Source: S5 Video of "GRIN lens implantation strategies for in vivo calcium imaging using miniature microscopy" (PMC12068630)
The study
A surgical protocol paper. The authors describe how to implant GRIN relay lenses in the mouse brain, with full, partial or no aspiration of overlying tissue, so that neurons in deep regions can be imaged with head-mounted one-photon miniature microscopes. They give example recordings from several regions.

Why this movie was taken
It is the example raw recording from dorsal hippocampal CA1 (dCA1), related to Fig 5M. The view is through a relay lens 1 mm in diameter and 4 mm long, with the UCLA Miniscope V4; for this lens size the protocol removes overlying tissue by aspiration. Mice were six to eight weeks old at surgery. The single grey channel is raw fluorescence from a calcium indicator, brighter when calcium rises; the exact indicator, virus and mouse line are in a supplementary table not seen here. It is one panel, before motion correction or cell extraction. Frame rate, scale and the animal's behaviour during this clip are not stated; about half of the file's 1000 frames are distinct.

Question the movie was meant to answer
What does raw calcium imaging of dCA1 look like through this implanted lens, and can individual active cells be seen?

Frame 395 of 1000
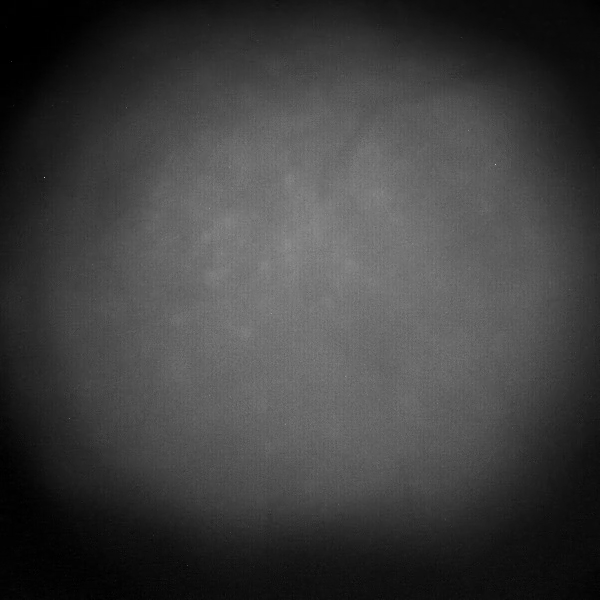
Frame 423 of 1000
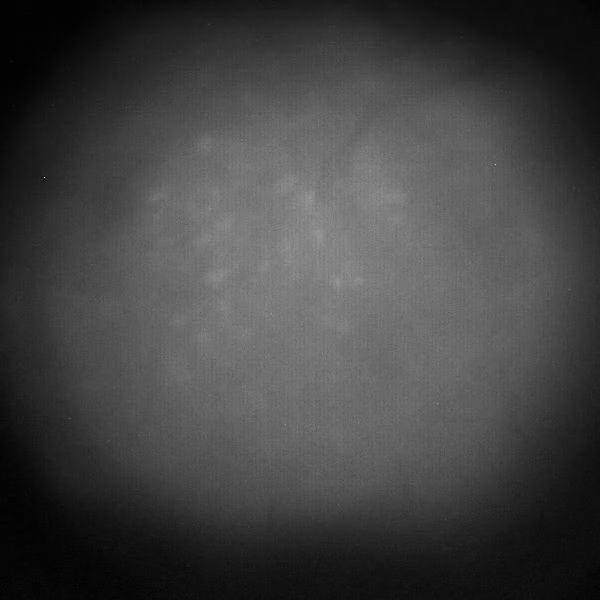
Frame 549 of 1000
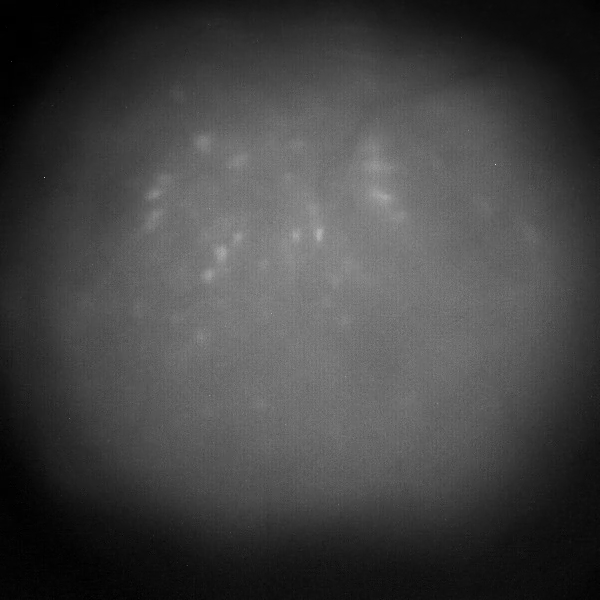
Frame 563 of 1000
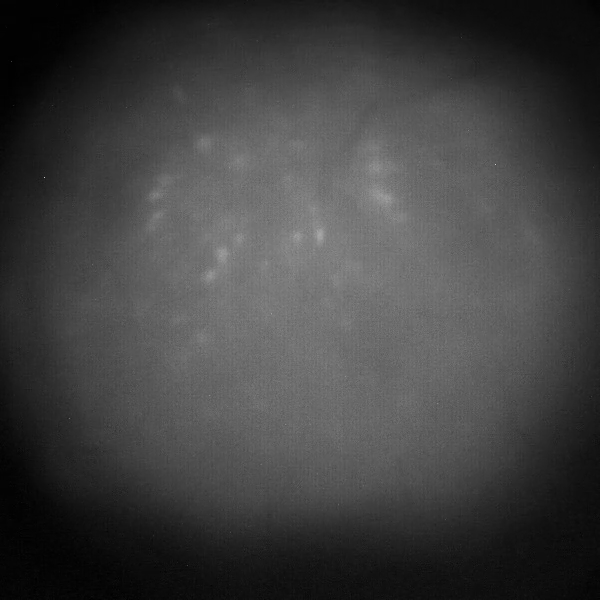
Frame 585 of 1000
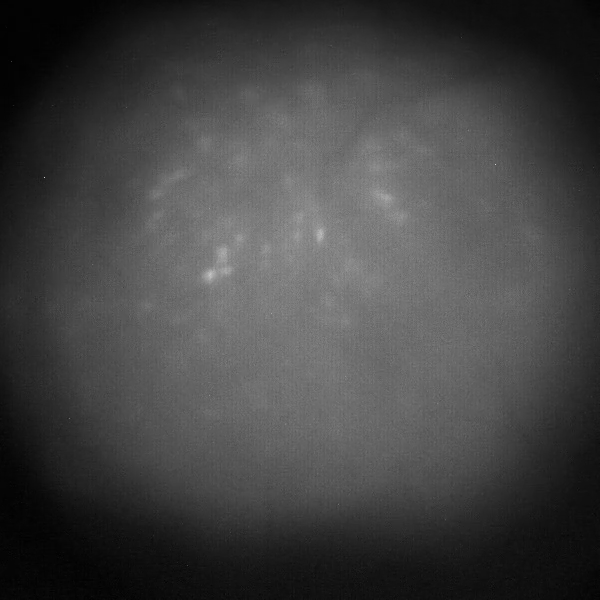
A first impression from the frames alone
Abrupt switch from sparse turnover to broad overlapping recruitment. Seen: CA1 has almost no distinct cells at 395-400. Several cells are lit by 423-428, and many well-separated cells are lit together by 457-514. The diffuse glow over them rises, and the dark band keeps its contrast. Known: CA1 population activity changes with locomotion, arousal and CA3/entorhinal drive. Inference: a shared change of input or brain state recruited much of the visible set and then decayed in stages. The overlap lasts far too many frames to be one very short synchronous event, though repeated events could build it up. The background gives no behaviour to explain it.

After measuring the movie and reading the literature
A burst of shared activity in hippocampal cells
After a quiet spell, roughly a quarter of the detectable hippocampal cells light up close together and a second rise follows; it is real in this one clip, but its cause is untested and it looks like ordinary grouped hippocampal activity broadened by slow calcium signals.

The cause of this event cannot be tested here: there is no behaviour, EEG or frame rate, and this is one episode in one animal with no second dCA1 movie.

What is seen is solid. Just before frame 415 the field is nearly silent: 1.4 of 93 sources active at 395-415. By 450-530 the mean is 24.2 of 93 and the maximum 29. None of 2000 circular shifts reached that maximum or the variance. Of 20 early sources, half start within 423-435, scattered across the active field.

It is not a visible focus jump. Cell-free texture holds its match (1.010 before, 0.997 at 430-460; a two-pixel blur gives 0.917), and the far arm of the vessel keeps its depth. There are weaker signs the other way: the index slips to 0.975 by 460-530 and later 0.934, and active count correlates with small lateral displacement (0.47, 0.42). These do not match the cell-by-cell onsets but are not nothing. The glow sits over active areas.

The reader's reading needs narrowing. About a quarter of detectable sources take part, not much of the set. Calcium decay widens the overlap, though how much is uncertain: the median fit is 35 distinct frames, but five pre-episode events give 22. Deconvolution shows at least two rises of shared drive, beginning near 430 and again near 585, with a trough between. A further split of the first rise is only suggestive, and the late peak clears the shuffle marginally. In the late rise 15 of 26 sources were carried over and 11 were new. So repeated grouped recruitment, which the reader allowed, fits better than one switch that simply decays; one prolonged state remains possible.

Movement is weakly supported. Image motion rises at onset, is low during the late rise, and is high near 285-300 without recruitment.

Indicator-induced microwaves spread between neighbours; 19 onsets here show no front or neighbour effect, though the late rise was not tested. Seizure-related waves more than double field brightness; here it changes a few percent.

The vCA1, CA2 and PrL movies show no clear excess over shuffle, 0 of 3, with PrL borderline. The paper does not discuss the event; Fig 5O, by eye, has moments when several dCA1 cells peak together. The nearest paper opened, PMC13400744, already reports subset recruitment in adult CA1 at state transitions. I judge this a sound observation of an ordinary phenomenon, cause unknown.

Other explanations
1. One prolonged raised state with continuous firing rather than discrete rises: about 13%. For: cells stay lit longer than passive decay; pre-episode decays are shorter. Against: clear drive trough at 515-563, which depends on a simple deconvolution.
2. Focus or axial shift: about 4%. Against: no jump in texture or vessel depth at onset; staggered onsets; changing active set. For: active count correlates with lateral displacement (0.47 and 0.42 on the two axes) and with the focus index (-0.28), and the index declines slowly to 0.934.
3. Chance overlap: about 3%. Against: 0 of 2000 shuffles. Caveat: one episode, sources selected on the same clip, some residual cross-talk.
4. LED/display change: about 1%. Rise is local and cell-shaped; flashes near 619 and 735 are separate.
5. Indicator-related calcium microwave: about 8%. For: slow, plateau-like; promoter and virus not seen. Against: 19 onsets show no plane front (R2 0.09, p=0.46) and no tendency for neighbours to start together (Mantel r -0.19, p=0.94). Not tested: travelling patch in the late rise, whose mid-left cells are adjacent by eye.
6. Seizure-like or spreading event: about 3%. Against: published waves average +218% field brightness; here a few percent. No EEG.
7. One very short synchronous event: about 3%. Against: late re-activation in 18 of 26 sources.

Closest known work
Nearest opened: PMC13400744 (passages). CA1 units in head-fixed adult mice; a subset increases firing at transitions from quiet to active immobility. Same: subset recruitment in adult CA1, possible without locomotion. Differs: electrical spikes and measured state; here calcium and unknown state, so I cannot show it is the same event.
PMC9363116 (passages): pup CA1 calcium imaging; population bursts alternate with low activity at P5-6 and are movement-linked. Differs: age, method, movement tracked.
PMC11265795 (passages): aberrant CA1 microwaves after synapsin-AAV, a patch 200-300 um wide recruiting neighbours. Differs: no such spread found at onset here.
PMC4770289 (passages): microendoscope CA1 seizure-related flashes and waves, field-wide and drug-induced; far larger.
PMC8775446 (passages): miniscope CA1 during exploration; no comparable event in passages read.
PMC12517686 (not opened, search abstract): about 40% of CA1 cells firing in 25 ms windows; voltage imaging.
What is left as new: no general finding, only this undescribed clip-level timing.

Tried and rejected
- Focus index from vessel pixels beside active cells: contaminated (1.08, then 1.6, then 0.43); replaced by cell-free texture and far vessel arm.
- Baseline drop in non-active cells in the first raster: attributed to high-pass rings around bright cells; annulus traces used.
- Two failed runs were redone.
- Plane front or neighbour spread: not found. Brain motion as sole cause: inconsistent.
- Earlier wording of 'three drive periods each above the 99.9th percentile' withdrawn: only first and last exceedance times were printed, and the separation within the first rise was not tested.
- Not run: travelling-patch test for the late rise; full non-rigid registration; significance of Fig 5O co-peaks. No seconds claimed, since frame rate is unknown.

